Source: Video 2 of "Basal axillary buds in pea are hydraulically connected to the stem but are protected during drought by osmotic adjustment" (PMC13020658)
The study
The authors use optical dendrometers (fixed close-up time-lapse cameras) to follow the size of node-2 axillary buds and the adjacent stem in garden pea (Pisum sativum cv. Torsdag), either well watered or droughted. Tissue profile area serves as a proxy for turgor and also records growth.

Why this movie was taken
It shows one droughted replicate, D1. Water was withheld from day 20 after sowing until rehydration on day 50; the label D1 (top right) turns blue upon rehydration. Stipules at node 2 were cut off on day 14 to expose the bud. Single view, in profile, no fluorescent markers: stem running vertically, bud on its right side, and on the left a fixed black paper strip, the reference for thermal expansion of the camera parts. Images were recorded every 5 min, but the interval between movie frames is not stated. The number at top left (17 to 53) is probably plant age in days. Lights 08:30-20:30; 24°C day, 12°C night. No scale bar.

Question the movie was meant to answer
How do the dimensions of the bud and of the adjacent stem behave over day-night cycles, during water deficit and after rewatering, and do the two tissues differ?

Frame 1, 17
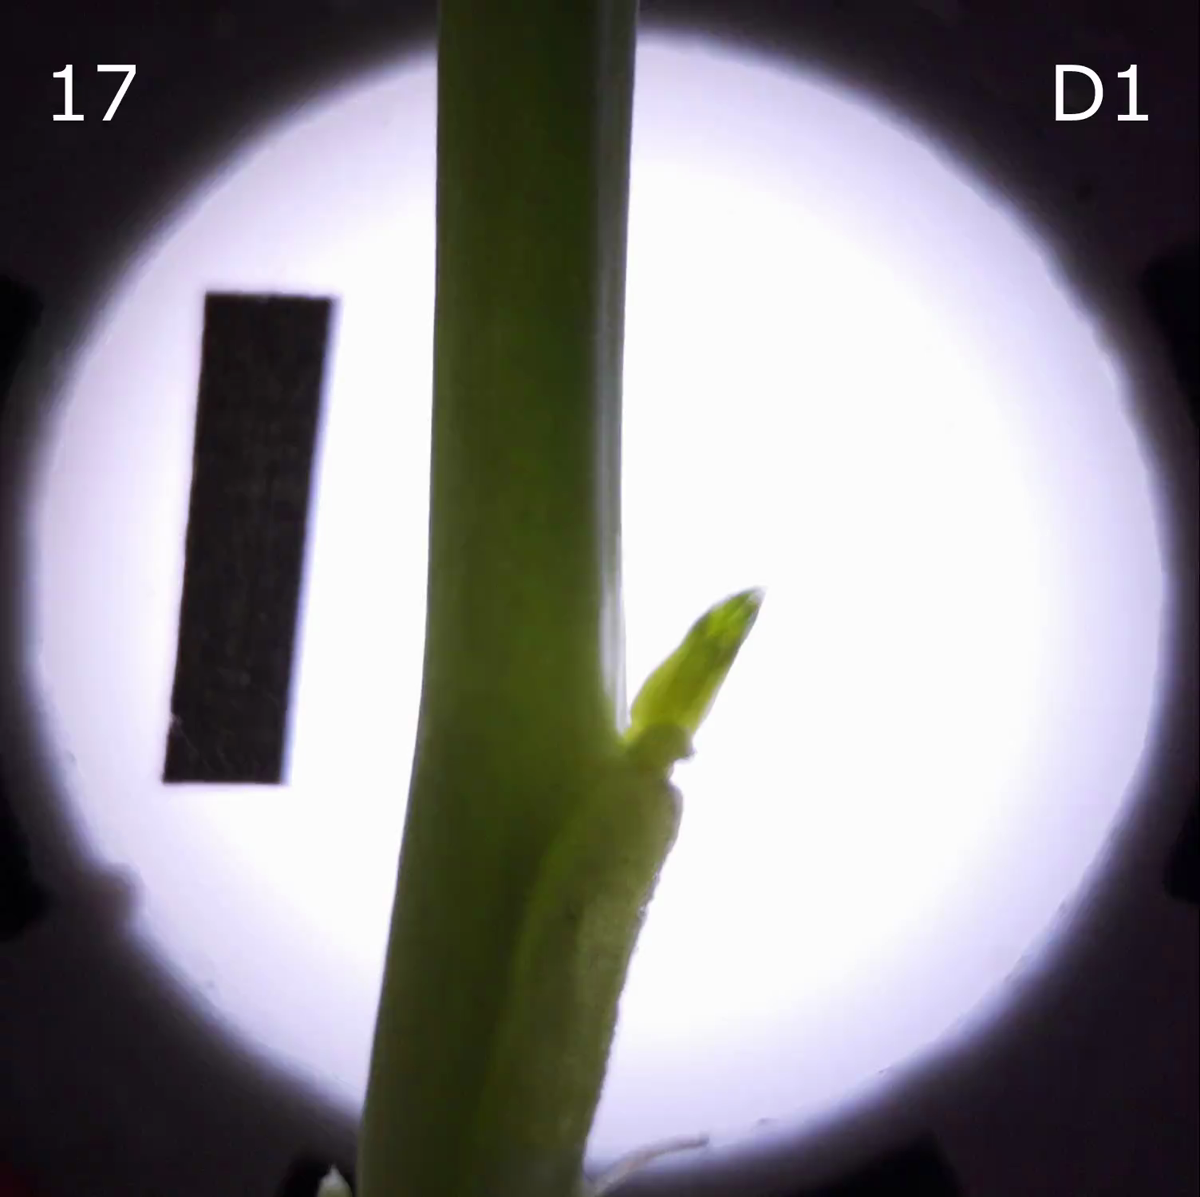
At node 2 of this pea, a small axillary bud sits just above the remains of its subtending leaf, probably the trimmed stipule base, next to a main stem that carries the transpiration stream. The bud is a miniature shoot: young leaves folded over a meristem. In pea, such basal buds are usually held back by the growing shoot tip through auxin, strigolactones and competition for sugar. Both tissues keep their shape by turgor. When leaves transpire by day, xylem tension normally draws water out of elastic living cells and the stem shrinks slightly, then refills at night; irreversible wall expansion adds growth on top. How closely the bud follows the stem depends on its vascular connection, its own water loss and its solutes, so drought and rewatering will test whether the two share one water status.

At day 17, if the clock is plant age, water has not yet been withheld. The stem is straight and smooth-sided and the bud stands firm, without wrinkles, consistent with good turgor. The bud is short and closed, its leaves still wrapped into a point, so it has not grown out into a branch. Whether it is truly arrested or growing slowly cannot be judged from one frame.

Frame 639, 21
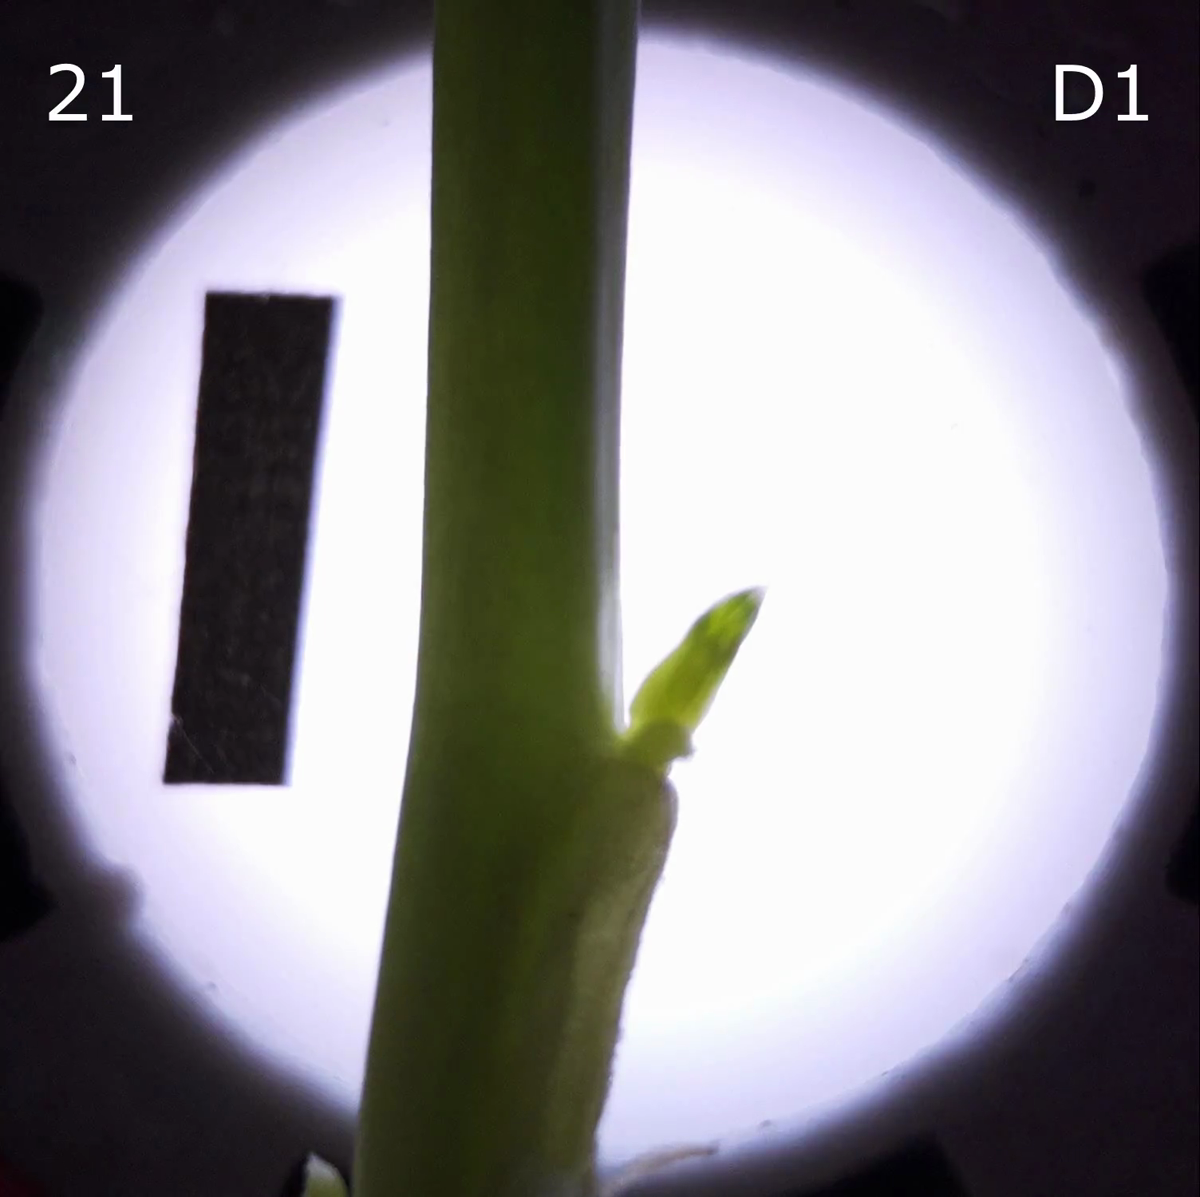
The main stem thickens very slightly while the axillary bud stays arrested, so over these four days irreversible growth goes to the stem. The stem's far flank moves outward by a few percent of its width while the reference strip holds still. This probably reflects wall expansion in living stem tissue, perhaps with some cambial activity, although part could be a different phase of the daily swelling cycle. The bud keeps the same length, its tip in the same place and its leaves wrapped, consistent with continued inhibition by the shoot tip.

The clearest change is in the remnant below the bud: its outer part turns dull and pale, the dull zone spreads inward, and its upper shoulder draws in. It is probably drying and senescing after the cut, which supports reading it as trimmed stipule tissue. This began before day 20, so it is not a drought response. About a day after watering stopped, neither bud nor stem shows visible water loss, presumably because the soil still supplies the roots.

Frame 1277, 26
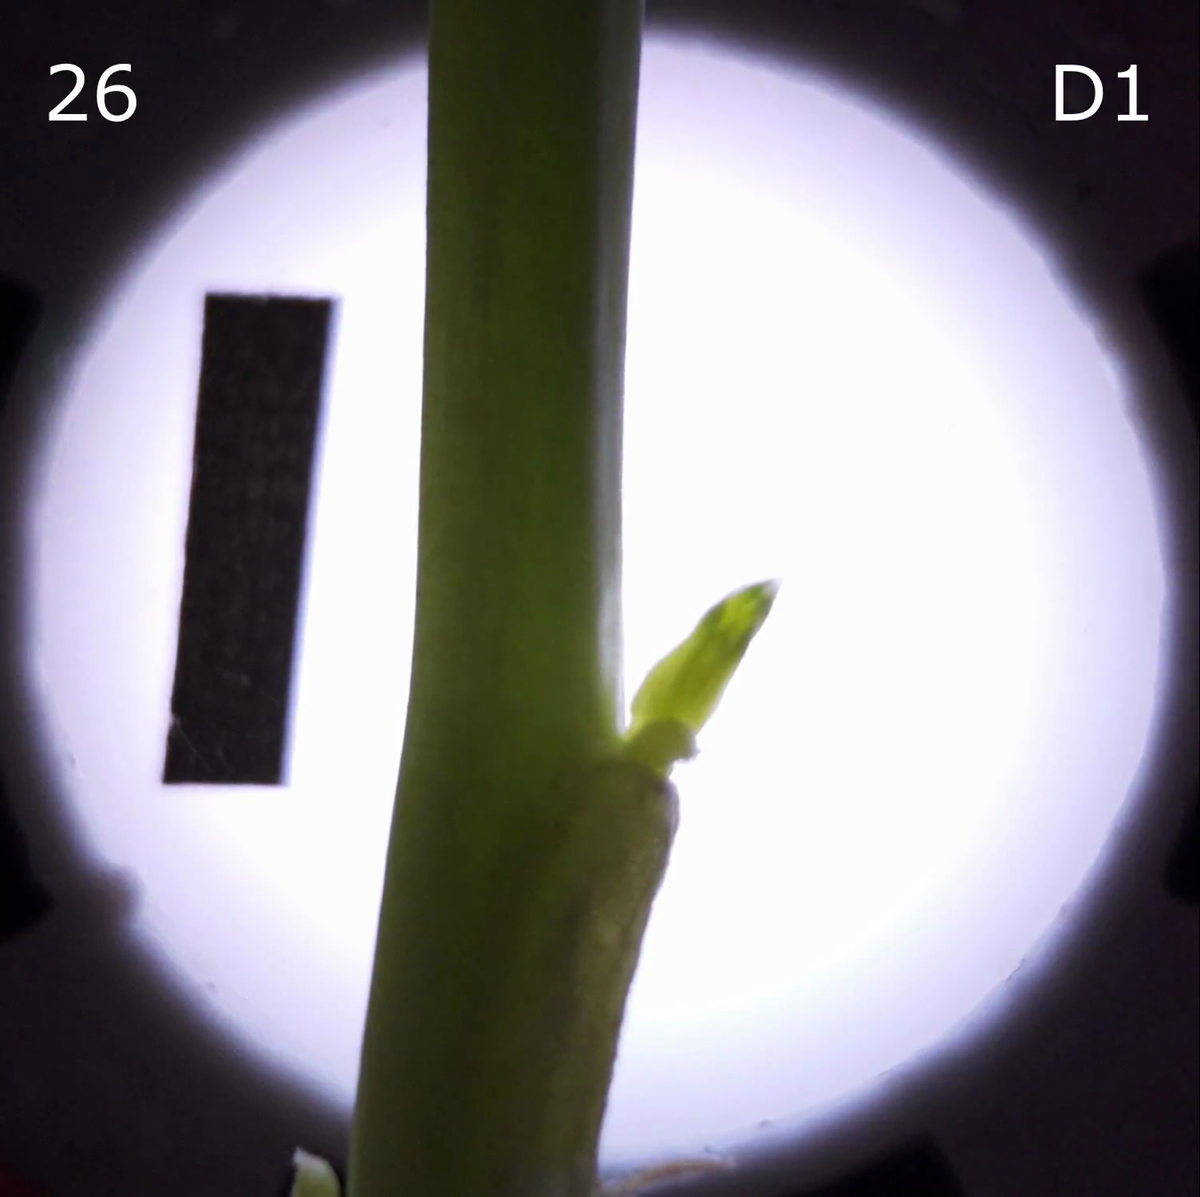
Six days after watering stopped, both tissues are still enlarging, so water deficit has not yet visibly halted growth in either. Wall expansion is among the first processes that drought slows in plants, so turgor is probably still above the yield threshold, with water left in the soil around the roots. The stem widens by nearly 4% in steps: almost all the gain comes between afternoon and midnight, while by day its width stays level or dips by a fraction of a percent. Tree stems likewise grow mainly at night, when the air is least drying (PMC8457160).

The bud holds its length until day 24, then lengthens by about 5% in some eight hours of that afternoon and evening, while its base stays put. It keeps this gain but adds only about 1% more by day 26, so this was a short burst, probably of cell expansion in the wrapped young leaves, although a leaf tip sliding free of the wrap could add length. The bud is strongly restrained rather than fully arrested: its leaves stay closed and no branch emerges. The trimmed remnant below continues to brown, consistent with senescence after cutting.

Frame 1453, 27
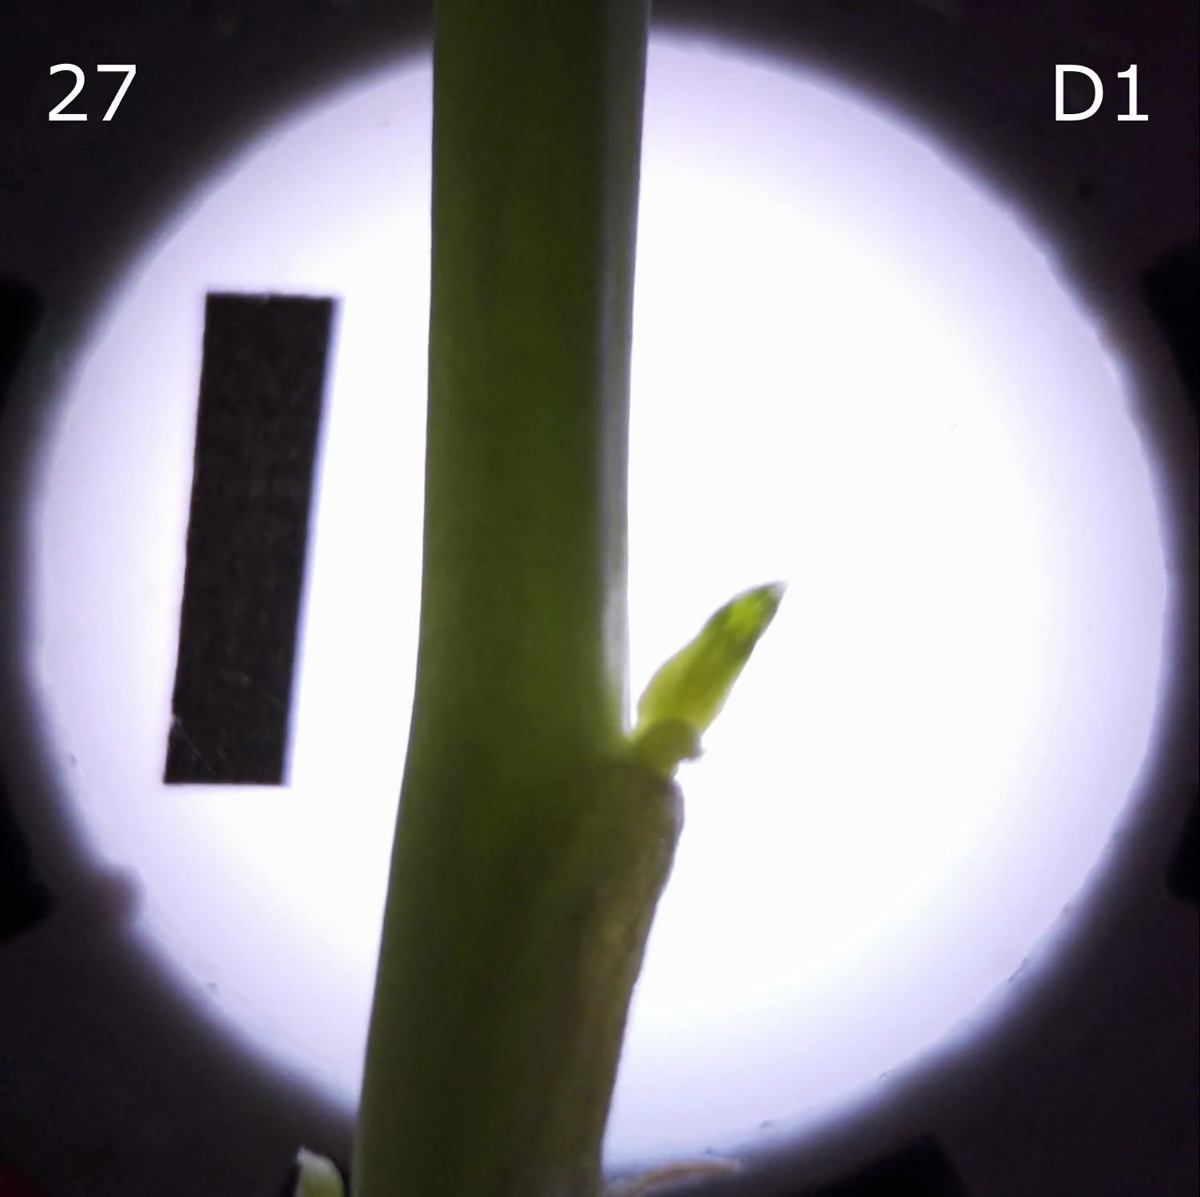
A day further into the water deficit, the stem still grows a little while the bud pauses, and both seem to hold their turgor. The stem widens by about 0.8% during the evening of day 26 and keeps most of this gain through the next day, so it is probably irreversible growth in its usual evening phase. By midday on day 27 its width has slipped back only slightly, as transpiration draws a little water from its cells. Late in the interval its two flanks also shift the same way and carry the bud with them while the reference strip barely moves. The whole stem has probably leaned slightly, perhaps through sway or a change in shoot posture, though a mechanical disturbance is possible.

The bud is no longer than at the same hour a day earlier, so its day-24 burst has not resumed. Its profile is 1-2% smaller by day than before dawn, which suggests a small reversible water loss in step with the stem's. One day is too short to say that drought has slowed expansion. The bud stays smooth and closed and the stem straight-sided, so the water supply apparently still covers losses in both tissues.

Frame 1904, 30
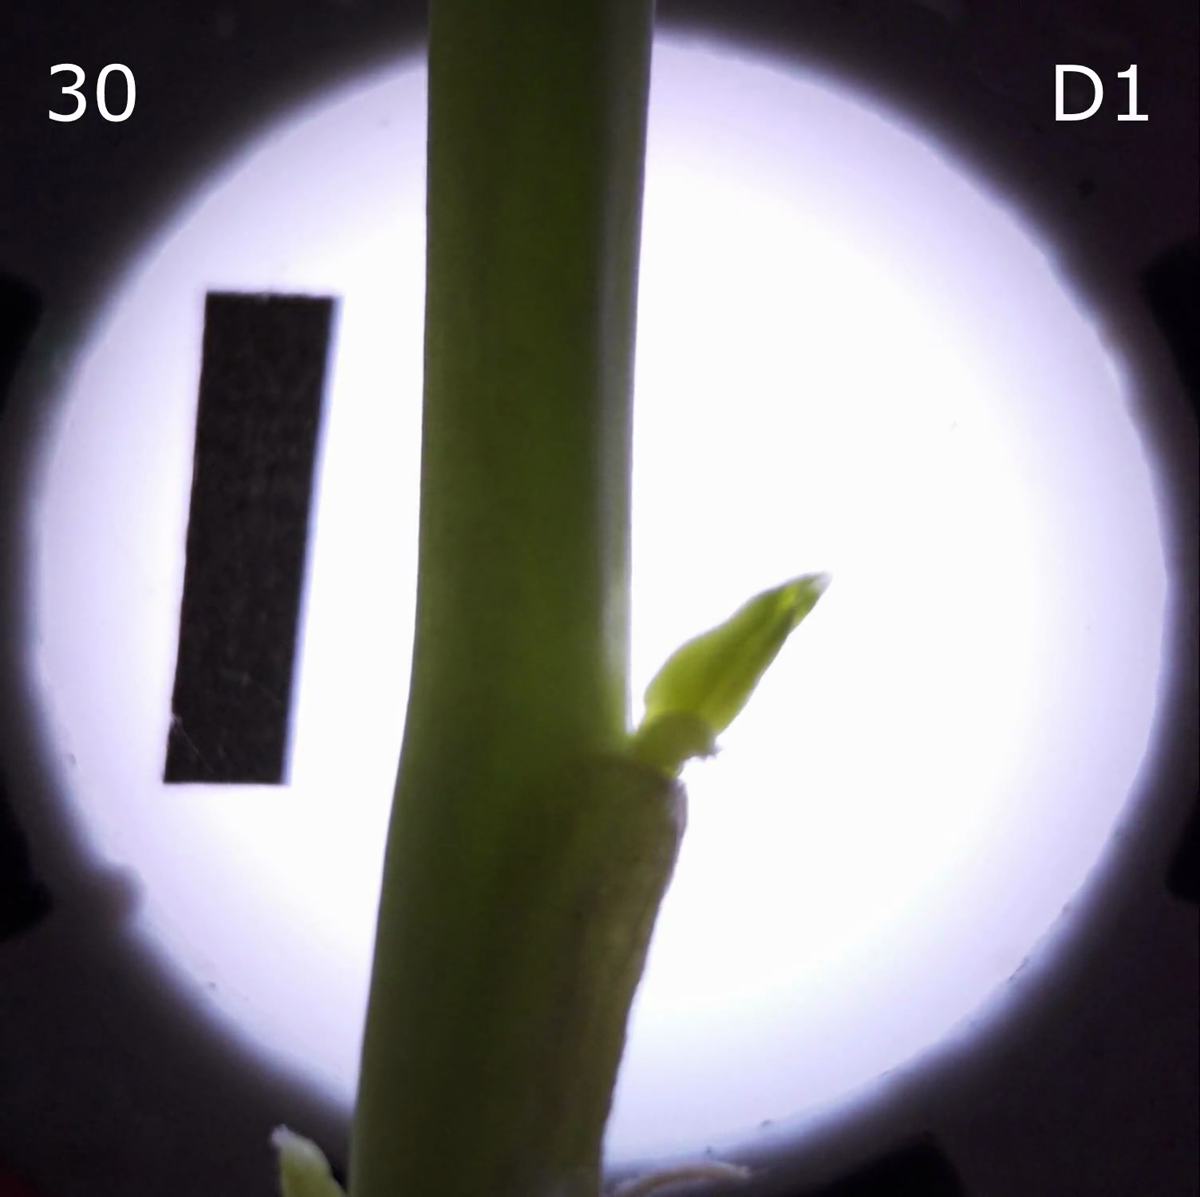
Ten days after watering stopped, the node-2 bud is in its longest spell of growth so far, so its cells must still hold enough turgor to stretch their walls. It lengthens by roughly 15%, mostly from day 28 on, its profile area grows by about 30% as its lower half broadens, and it tilts about six degrees farther from the stem while its base stays anchored. The growth comes in pulses between midday and midnight, with almost none from midnight to late morning, and no pulse is given back. It is therefore mainly irreversible, probably expansion of the folded leaves and short axis, perhaps with some cell division. The leaves remain wrapped, so this is not yet a branch.

The stem thickens by about 4-5%, both flanks moving outward against the fixed strip and mostly between late afternoon and midnight, so it too is still gaining water and probably wall material. Shared timing suggests that both expand when daytime tension relaxes, although the bud starts earlier in the day and gains relatively more. A small shoot at the stem's base, probably a lower axillary bud, also extends. The bud's standstill on day 27 was therefore brief, not the onset of drought-limited growth.

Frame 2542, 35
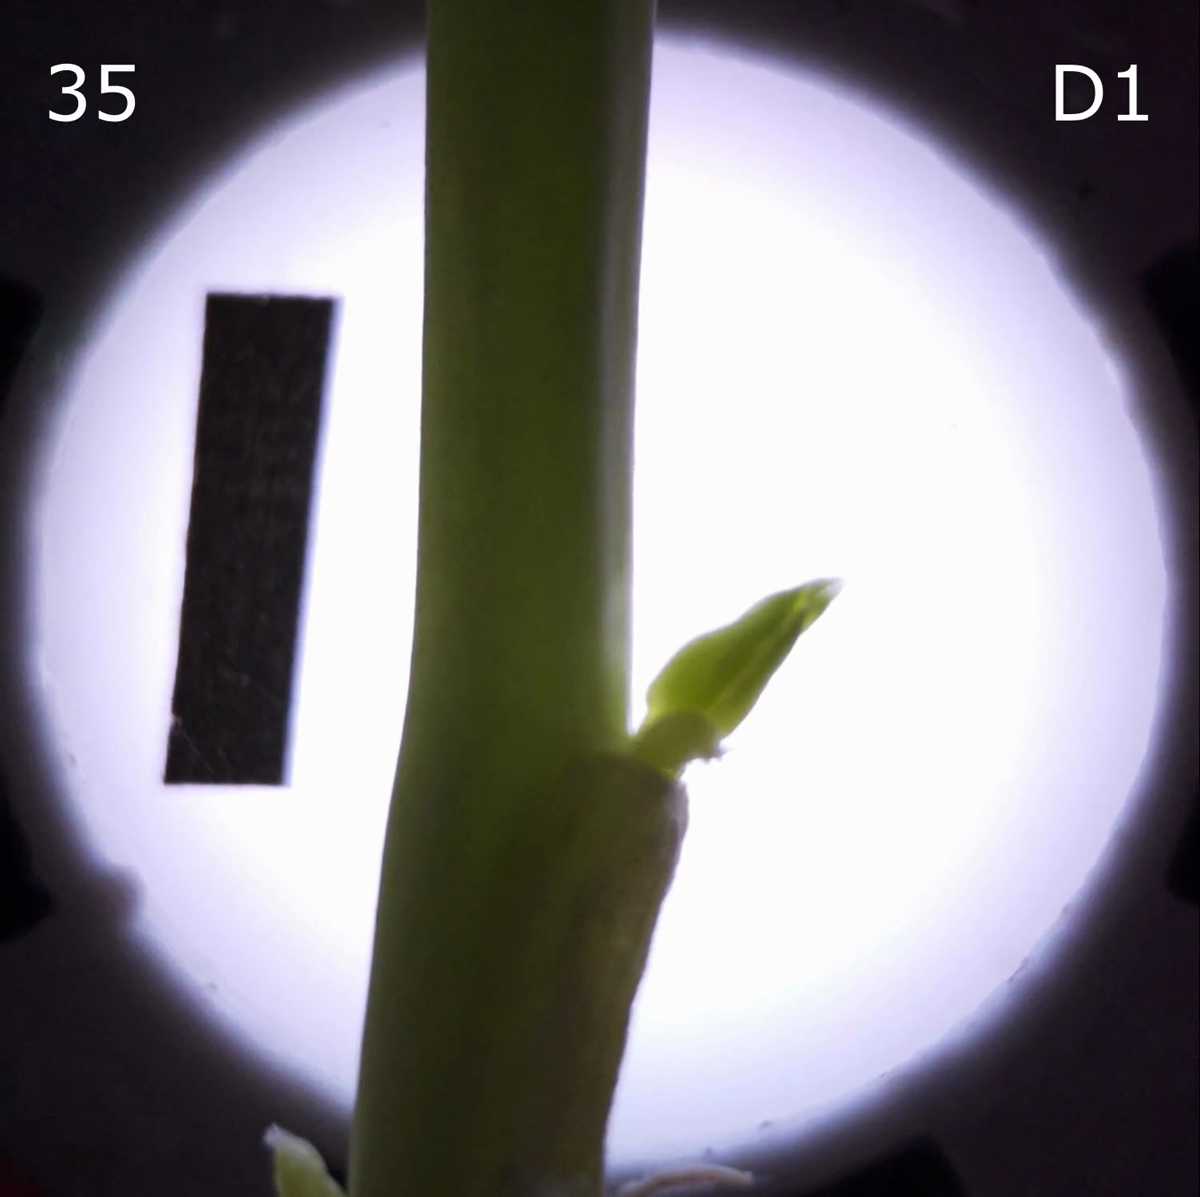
Growth in both tissues fades to almost nothing between days 30 and 35, though neither visibly loses turgor. The bud lengthens by only about 2%, nearly all of it by about day 32, along with some further tilt away from the stem. The stem still gains about 2% up to days 32-33, again in evening steps, and then the evening steps stop. Its midday dip deepens slightly, to nearly 1%, and is made good each night, so its cells lose a little more water by day but still refill fully.

Fifteen days after watering stopped, the likely cause is that turgor has fallen towards the yield threshold of the walls, or that drought signals such as ABA have stiffened them. In plants generally, expansion stops well before tissue shrinks or wilts, and the smooth, plump bud and straight stem fit that stage. In well-watered plants of the same study, stems thickened by roughly a further 10% over these days, so maturation alone is unlikely to explain the stem's plateau. Renewed inhibition by the shoot tip could still contribute in the bud. So far, bud and stem slow together, with no sign that one is losing water before the other.

